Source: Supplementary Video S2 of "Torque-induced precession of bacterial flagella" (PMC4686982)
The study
The authors combine fluid-mechanics simulations, theory and bead-assay experiments to study how a single bacterial flagellum moves when its motor turns it close to a surface.

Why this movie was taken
It is one of three example recordings (Videos S1-S3) from the bead assay. An Escherichia coli cell body is fixed to a glass surface, and a 250 nm gold nanoparticle is attached to its truncated flagellum as a position probe. The strain described is JHC36 (ΔcheY, fliC sticky, ΔpilA, ΔmotAmotB), with chimeric PomA/PotB motors expressed from an IPTG-inducible plasmid. The bright spot on the dark background is presumably the nanoparticle; the cell and filament are not labelled. Single panel, inverted microscope, high-speed camera at 2000 frames per second, 23 °C. The playback rate and whether every recorded frame is kept are not stated; many frames in the file are repeats. There is no printed clock. A white bar at lower left is presumably a scale bar; its length is not given in the text available.

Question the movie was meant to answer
What path does the nanoparticle follow over time, and how regular is its motion?

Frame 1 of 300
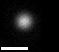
A single flagellar motor of an *E. coli* cell stuck to glass is the machine under study here, read out through a gold nanoparticle riding on the stub of its filament. In this motor, stator units anchored in the cell wall let ions flow into the cell and use that energy to push the rotor around; a flexible hook passes the torque to the filament. The chimeric PomA/PotB stators replace the native MotA/MotB and are known from other work to run on sodium ions (PMC8661058), and IPTG sets how many are made. Without CheY, the motor should turn counterclockwise without switching, so any irregularity should not come from reversals. The sticky flagellin lets the particle bind, and its small drag loads the motor only lightly. The experiment asks whether the stub and particle trace a steady orbit or wander as the hook bends and fluid forces from the nearby glass act on them.

At this instant the particle, presumably the one bright spot, is compact and roughly round, without an arc-shaped smear, so it moved little relative to its optical blur during the exposure. Blur and display contrast both shape the spot, so its width should not be read as the particle's real 250 nm size. The cell, hook and filament are unseen, and one position cannot reveal whether the motor is turning, or how fast.

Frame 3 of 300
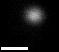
The stub and its particle are swinging sideways, consistent with the motor driving them around an orbit. Over three successive positions the particle advances along a short path that bends clockwise as displayed, covering a little under half the scale-bar length. The second step is longer than the first, which could reflect uneven rotation, a non-circular or tilted orbit, or thermal kicks on the flexible hook; so short an arc cannot separate these.

The clockwise bend need not conflict with a ΔcheY motor turning counterclockwise, because that sense is defined looking at the cell from outside along the filament, and the viewing side and any image mirroring are unknown. By the last position the particle's image is dimmer and slightly stretched along its travel, probably from faster motion during the exposure, though a change in height above the glass could also dim it. Speed cannot be given without the true frame spacing.

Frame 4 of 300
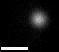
The motor is probably still turning the stub the same way. The particle moves on by roughly a fifth of the scale-bar length, and its path bends further clockwise as displayed, so the turning sense noted earlier persists for another step. At this scale water's drag leaves no useful coasting, so sustained turning needs continuing torque passed through the hook. Thermal kicks alone would tend to reverse the path as often as extend it, though so few steps are only modest evidence.

The particle's image is still dim, but its slight stretch now lies nearer the new heading, with a faint trail toward where it came from. This favours travel during the exposure as the cause of the stretch; a change in height could still contribute to the dimness. The step seems somewhat shorter than the last, so the pace may be uneven, but less than one orbit cannot show whether that repeats.

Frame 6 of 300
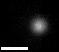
The motor probably keeps driving the stub the same way around, but the particle's pace has dropped. Its two steps cover only about a quarter of the scale-bar length together, roughly an eighth each, against about a fifth in the step before. The path first bends clockwise as displayed and then runs nearly straight, with no backtracking, as expected without CheY. A slower stretch need not mean the motor lost torque: the hook could be bending, drag could be rising nearer the glass, or a tilted orbit could be foreshortened in projection. Thermal kicks or uneven frame spacing in the file could also do it.

The particle stays about as dim even though it moves less per step and looks rounder at both of these positions. This weakens my earlier preference for motion blur as the cause of the dimness and makes a change in height, or tilt of the stub, more plausible.

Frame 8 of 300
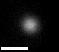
The motor is still carrying the stub around in the same sense, and the slowdown noted earlier has proved brief. The particle first advances by roughly a seventh of the scale-bar length, similar to the preceding slow step. It then covers a little under a quarter, about the pace seen before the slowdown. Its heading swings clockwise as displayed by roughly 50 to 60 degrees between these two steps, again without backtracking.

So quick a recovery makes a lasting torque change, such as a stator unit leaving, an unlikely cause. Hook bending, uneven drag near the glass, a tilted or elongated orbit seen in projection, thermal kicks or uneven frame spacing all remain possible; only repeats at the same part of later orbits would favour geometry.

The particle stays dim and broad through both the slower and the faster step, so its dimness does not simply follow speed. That modestly favours a change in height or stub tilt, though neither is measured here.

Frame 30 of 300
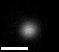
The motor has now carried the stub through about three complete turns in the sense seen before, with no backtracking, as expected without CheY. In the latest, the particle circles clockwise as displayed and comes back near its starting side in seven steps.

The path is not a fixed circle. This loop is about half a scale bar across one way and a third the other, it ends roughly a tenth of a bar from where it began, and the position at frame 8 lies outside it. Over the three turns the loop's centre has shifted by about two-fifths of a bar, steadily rather than back and forth. So the stub spins while its mean direction swings more slowly. Hook bending and fluid forces near the glass could each cause such a swing; thermal kicks alone would be expected to wander more randomly, and a fixed tilted orbit could explain the elongation but not the shift.

Step length still varies about twofold. The authors list a spin of about 150 turns per second for this recording, which matches seven steps per turn if the frames are about 1 ms apart, every second camera frame. That is faster than the roughly 80 per second reported for sodium-driven chimeric motors carrying 1 µm beads (PMC8661058), as a smaller load would allow.

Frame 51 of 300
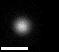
The motor has turned the stub about three more times in the same sense at about the same rate, six to seven steps per turn, with no backtracking. This gives no sign of torque loss.

The orbit has changed more than the turnover time. Its centre has shifted by about another third of a bar, and the drift has curved clockwise as displayed, the same sense as the spin. The stub's mean direction therefore seems to be swinging around rather than wandering. Over the same turns the particle's loop has narrowed step by step: it is still about half a scale bar long but only about an eighth wide, against a third before, and the last turn closes almost exactly. Because the torque is generated upstream, the hook or stub has probably changed its lean, perhaps through hook bending under fluid forces near the glass.

The particle creeps around both tips and runs fast along both sides, as steady rotation on a tilted circle would look in projection; a truly flattened path could look similar. This favours geometry for at least some of the uneven pace. The particle's image is dimmest during the fast passes and brighter near the tips, which partly restores motion blur as a cause of dimming.

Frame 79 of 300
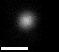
The motor keeps driving the stub in the same sense, through about four and a half more turns, and the orbit has opened out again. The particle's narrow loop, about an eighth of a scale bar wide before, widened turn by turn to roughly half a bar by two-fifths, with no backtracking. Meanwhile the loop's centre has swung on clockwise as displayed and is back near the side where it lay around frame 8. The stub's mean direction has thus nearly completed a slow circuit in about 70 frames, 11 turns of the motor. A steady one-way swing fits an ordered motion of the bent hook and stub, possibly driven by fluid forces near the glass, better than thermal wandering. The last position falls inside the loop just traced, as expected if the centre is still moving.

Because the long dimension barely changed, a shift in the lean of the hook or stub fits better than a change in the particle's reach.

One turn now takes about six steps rather than seven. At about 1 ms per frame that is near 165 turns per second, a small rise that the drifting orbit could partly mimic.

Steps still vary nearly twofold although the orbit is rounder, more than the tilt of a circle would predict. Uneven drag, hook elasticity or thermal kicks probably also contribute.

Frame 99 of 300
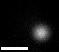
The motor still turns the stub in the same sense without backtracking, about three and a half more turns, but the whole orbit has moved. The position that lay inside the earlier loop is now about a third of a scale bar outside the particle's path. The loop's centre did not jump: it kept swinging clockwise as displayed, by about a third of a circuit, and now lies close to where it was at frame 30. The stub has therefore finished one slow circuit and begun another over the same ground. A change in tilt about a fixed centre would not do this, and a one-off slip of the cell body would not bring the orbit back. A bent hook and stub swinging around a mean axis is the likelier cause, though a regularly rocking cell body remains possible.

The orbit also changes as it travels. It is nearly round partway through, then narrows to about a third of a bar, about as it was at frame 30, so its shape seems to follow where the stub points.

One turn takes five to seven steps here and just under six at the end, near 175 per second at about 1 ms per frame. Motor speed may have risen slightly, but the changing orbit could mimic part of this. Steps vary about twofold, so uneven pacing persists.

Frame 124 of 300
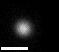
The motor still turns the stub in the same sense without backtracking, nearly four more turns, and the orbit has swung on and collapsed into a narrow loop. The previous position is now over a third of a scale bar outside the particle's path. The loop's centre moved smoothly clockwise as displayed, by a little under a quarter of a circuit, into the region where the first narrow loop was seen near frame 45. So narrowing returned when the stub pointed the same way. That ties the orbit's shape to the phase of the slow swing, and fits a bent hook and stub circling near the glass better than thermal kicks or a slip of the cell body.

The loop is a little over half a bar long but only about an eighth wide. The particle creeps around both ends and runs two to three times faster along the sides, as in the earlier narrow loop. That recurrence supports a tilted orbit as a major source of uneven pace in this state, though a truly flattened path could do the same.

After seven steps the turn is just short of closing, so rotation is near 140 per second at about 1 ms per frame. The earlier faster pace has not lasted, which argues against a lasting rise in motor speed.

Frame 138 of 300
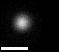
The motor keeps driving the stub through about two more turns, at a similar or slightly slower rate, and the orbit is now almost edge-on or nearly flattened. The particle runs out and back about half a scale bar along paths only about a twentieth of a bar apart, against an eighth before. The order is still clockwise as displayed, but at this width the sense is barely resolved. If the orbit tilted past edge-on, its displayed sense could flip without a motor reversal.

The slow swing has not stopped. The loop's centre has moved on by about a fifth of a bar in the same clockwise sense, but this time roughly along the loop's own length, so the previous position still lies almost on the new path. The further narrowing therefore continues the same change of lean as the stub circles, probably through hook bending under fluid forces near the glass.

The particle creeps at one end and runs several-fold faster along the sides, again favouring a tilted orbit. After seven steps it has passed its start by about a tenth of a bar and is still moving outward, as expected if the whole orbit is being carried that way, so this loop cannot give an exact turning rate.

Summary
The stator units convert an ion flow into torque, the rotor turns, and the flexible hook passes that torque to the truncated filament carrying the nanoparticle. From frame 1 to 138 the motor kept driving the stub through about 21 turns, 6 to 7 frames each. The authors list a spin of about 150 turns per second for this recording, which fits frames about 1 ms apart, so this stretch lasts about 0.14 s. The turning sense stayed clockwise as displayed, as expected without CheY. On top of this spin the whole orbit travelled slowly around a larger loop in the same sense, without ever going back. The orbit was open around frame 30, narrow by 51, open again by 79, and nearly edge-on by 138, changing gradually with the direction the stub pointed. The stub therefore precesses: it spins fast and revolves slowly. Hook bending under fluid forces near the glass is a likely cause, with thermal kicks adding irregularity.

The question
The movie answers it well for the path. The nanoparticle follows a fast loop, about half a scale bar long, whose centre circles a second loop about a quarter of a bar in radius. The spin is fairly regular (mostly 5 to 8 frames per turn). The slow circuit took about 75 to 85 frames at first; over all 300 frames it recurs more than three times, averaging about 85 to 90 frames, or roughly 13 turns. That agrees with the authors' listed revolution of about 11 per second. Frames 8–79 show most of the first circuit; 99, 124 and 138 show the second passing the same places with similar loop shapes. The movie alone cannot show a fluid-mechanical cause, and no absolute size can be read without the scale-bar length.

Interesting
First, the slow revolution goes the same way as the spin and never reverses, so it is not random wandering of the hook. I am confident in the revolution, less so in its cause. Varying motor speed, viscosity and distance from the glass would separate fluid forces from hook elasticity or a rocking cell body.

Second, the loop narrows to about a tenth of a bar on one side of each slow circuit and opens to about two-fifths on the other, while its length stays near half a bar. Foreshortening as the stub leans over on that side would explain this, and implies that the axis of the slow revolution is itself tilted to the glass; a path truly flattened by the wall could look the same. Confidence is moderate; three-dimensional tracking would decide.

Third, the apparent turn time shortened to just under six frames around frames 60–110, then returned to about seven. The next slow circuit did not repeat this clearly, so small changes in motor speed are possible. The particle's image is dimmer when it moves faster, and also on the side where the orbit is open, so both motion blur and height or tilt probably contribute. Shorter exposures and 10,000 frames per second or more, with sodium varied, would help.

